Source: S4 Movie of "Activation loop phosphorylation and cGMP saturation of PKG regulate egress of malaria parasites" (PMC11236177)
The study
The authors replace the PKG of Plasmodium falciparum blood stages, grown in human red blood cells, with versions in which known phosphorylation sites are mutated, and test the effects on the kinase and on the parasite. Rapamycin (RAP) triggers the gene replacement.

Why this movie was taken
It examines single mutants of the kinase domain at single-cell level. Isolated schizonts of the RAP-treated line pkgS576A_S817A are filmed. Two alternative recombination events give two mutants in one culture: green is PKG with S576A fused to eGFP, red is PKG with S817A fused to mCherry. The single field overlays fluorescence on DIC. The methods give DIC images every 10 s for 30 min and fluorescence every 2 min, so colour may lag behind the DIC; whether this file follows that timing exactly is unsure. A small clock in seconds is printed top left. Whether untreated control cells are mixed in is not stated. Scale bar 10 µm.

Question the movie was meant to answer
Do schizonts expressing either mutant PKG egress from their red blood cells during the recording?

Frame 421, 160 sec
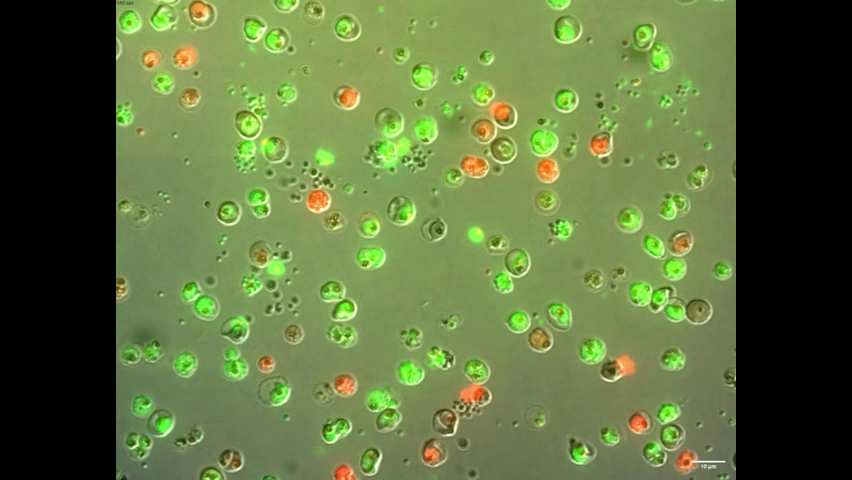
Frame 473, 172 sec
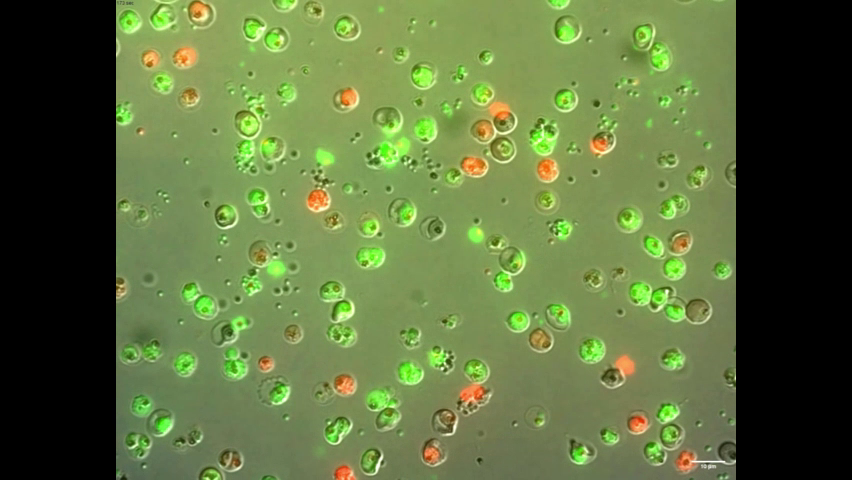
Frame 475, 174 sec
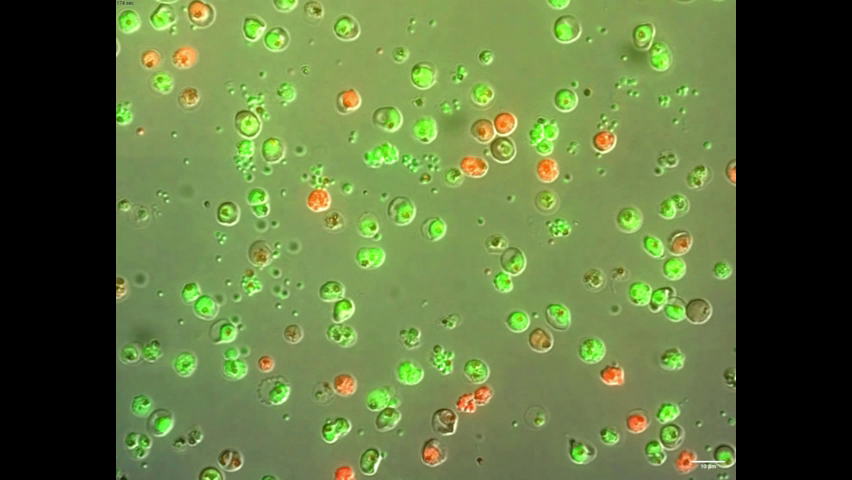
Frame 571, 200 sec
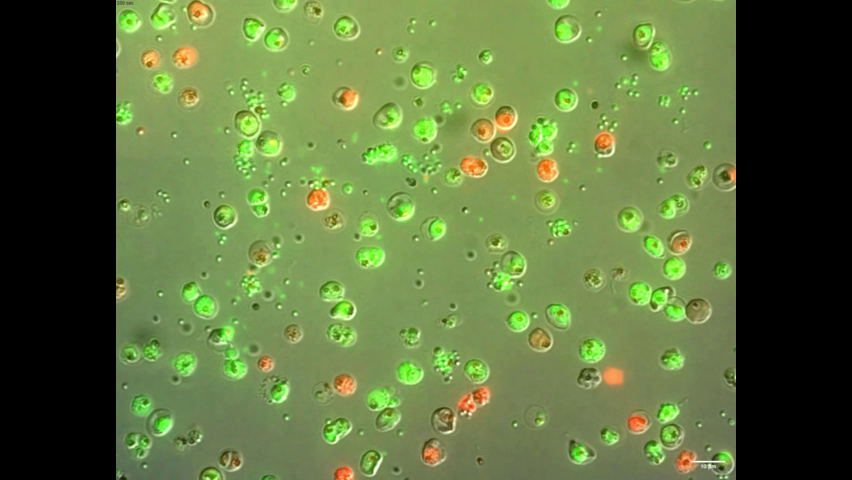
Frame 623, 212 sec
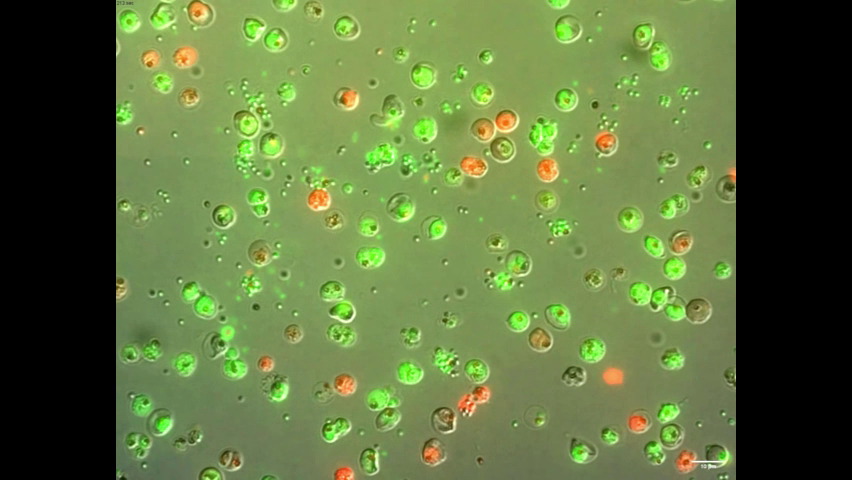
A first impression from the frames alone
One host cell opens but only one of three parasite lobes releases daughters. Frames and notes: the shared outline is lost between consecutive DIC images; one lobe becomes a loose clump of daughters and two stay compact and eGFP-positive at later exposures. The first S817A release likewise left a compact mCherry-positive partner beside it. Inference: these were multiply infected cells in which readiness is set inside each vacuole, so one parasite can open the host while its sister is not ready. The stranded parasites would then sit in a ruptured host, exposed to external ionic conditions.

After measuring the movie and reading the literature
One parasite exits, its cell-mate stays packed
In three lobed red blood cells of this movie, each probably holding two or three malaria parasites, the cell opened but the lobes behaved differently: one loosened or shed its daughters while a neighbour stayed packed for a time or to the end of the film.

What cannot be tested comes first: this film has no label for the vacuole or red-cell membrane and no z-stack, so 'one parasite was ready and its sister was not' remains an inference.

What is seen is an opened red cell whose lobes then behave differently. I found this in three of three releases from visibly lobed cells, among about twelve releases recognised by eye. Lobed cells were noticed partly because of the outcome, so that is no rate. Daughters clearly move off in two of the three.

The reader's cell is the one where they do not. It is a single body about 8 µm across, creased from the first frame. Between DIC images 437 and 441 its outline gives way and three bodies appear, one knobbly and two rimmed. But the knobbly one never scatters, and neither motion nor texture sets it apart; its spatial texture is even lower than that of the right compact lobe.

The red cell mentioned in passing is stronger, for a while. After opening near frame 361, one half becomes a mobile cluster (texture correlation 0.07) and the other a steadier rimmed body (0.61). The partner turns lumpy at 449-473, and by 530-623 the contrast has gone. That is a delay or a slow loosening, not proven stranding. A third, green cell looks similar but was not quantified.

In S5, with other mutations, one bilobed cell among roughly twenty releases rounds up inside one outline, then one lobe sheds daughters while the other stays rimmed to the end. A probable wild-type cell in S6 leaves a round body, but earlier double infection is unclear. S1 gave no clear case; S2 and S3 were uninformative.

Multiple infection with unequal maturity is the simplest account. PKG is required for release of a protease into the vacuole (abstract), so private timing would be unsurprising. The serious rival is leftover membrane holding some daughters after every vacuole has opened. Such trapping is published for SERA5-null parasites, and the still lobe in the first cell, the late loosening in the second, and clumps left by single-looking cells all fit it.

The paper calls egress normal; S5 Fig shows other, single cells. Fig 3 was read only as a caption. Delays are uncertain, because the printed clock and Methods intervals disagree. A vacuole-membrane label in doubly infected schizonts would decide the matter.

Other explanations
1. Residual membrane wrapping: all vacuoles have opened and leftover red-cell or vacuole membrane holds some daughters. For: A's lobes are equally immobile; B's partner loosens later; some single-looking cells in S4 stay clumped after opening (x320 y338 and x448 y89 in call-15 coordinates); SERA5-null parasites form transiently trapped asymmetric clusters. Against: smooth rims and unresolved daughters for long periods by eye. About 0.35.
2. Touching but separate red cells. For: B is a bilobed pair throughout and C resembles one. Against: A is one 8 µm body and its whole outline changes in one DIC image; S5 lobes share one outline. About 0.08 for A, 0.2 for B and C.
3. Residual body or dying parasite: plausible for S6 and D; less so for A, whose lobes are about 5 µm by eye and eGFP-positive. About 0.1.
4. Mutant effect of S576A or S817A: S5 argues against, S6 doubtfully; no rate was compared, so a change in frequency is untested. About 0.05.
5. Stale colour explains displaced colour patches; the finding rests on DIC.

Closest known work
PMC5500368 (opened by search terms), the nearest: SERA5-null schizonts release daughters in asymmetric clusters transiently trapped in partly ruptured membranes; vacuole rupture often just precedes red-cell rupture. Same: uneven, incomplete dispersal after opening. Differs: the passages read do not compare sibling parasites in one host. What is left as new: unequal outcome between lobes of one opened host, in non-SERA5 lines.
PMC13183284 (opened by search terms), PMC11731718: no hit for multiply infected cells. PMC3564835: hits do not concern double infection. PMC3649973 (abstract only): PKG is required for SUB1 discharge into the vacuole; not opened.

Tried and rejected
DIC area segmentation of A merged it with the red neighbour; replaced by an eGFP mask. Motion and texture measures failed to separate A's lobes, though they did separate B's at 391-449, so for A this is a real negative. eGFP retention does not distinguish released from unreleased, as free daughters keep it. The event detector returned many drifting cells and found candidates only; no frequency is claimed. S5 lobes as an eGFP plus mCherry pair: the left lobe's red excess was 7-8 levels, not above the right lobe's 12-13, so no mixed infection is shown. S2 and S3 montages were not rescaled.

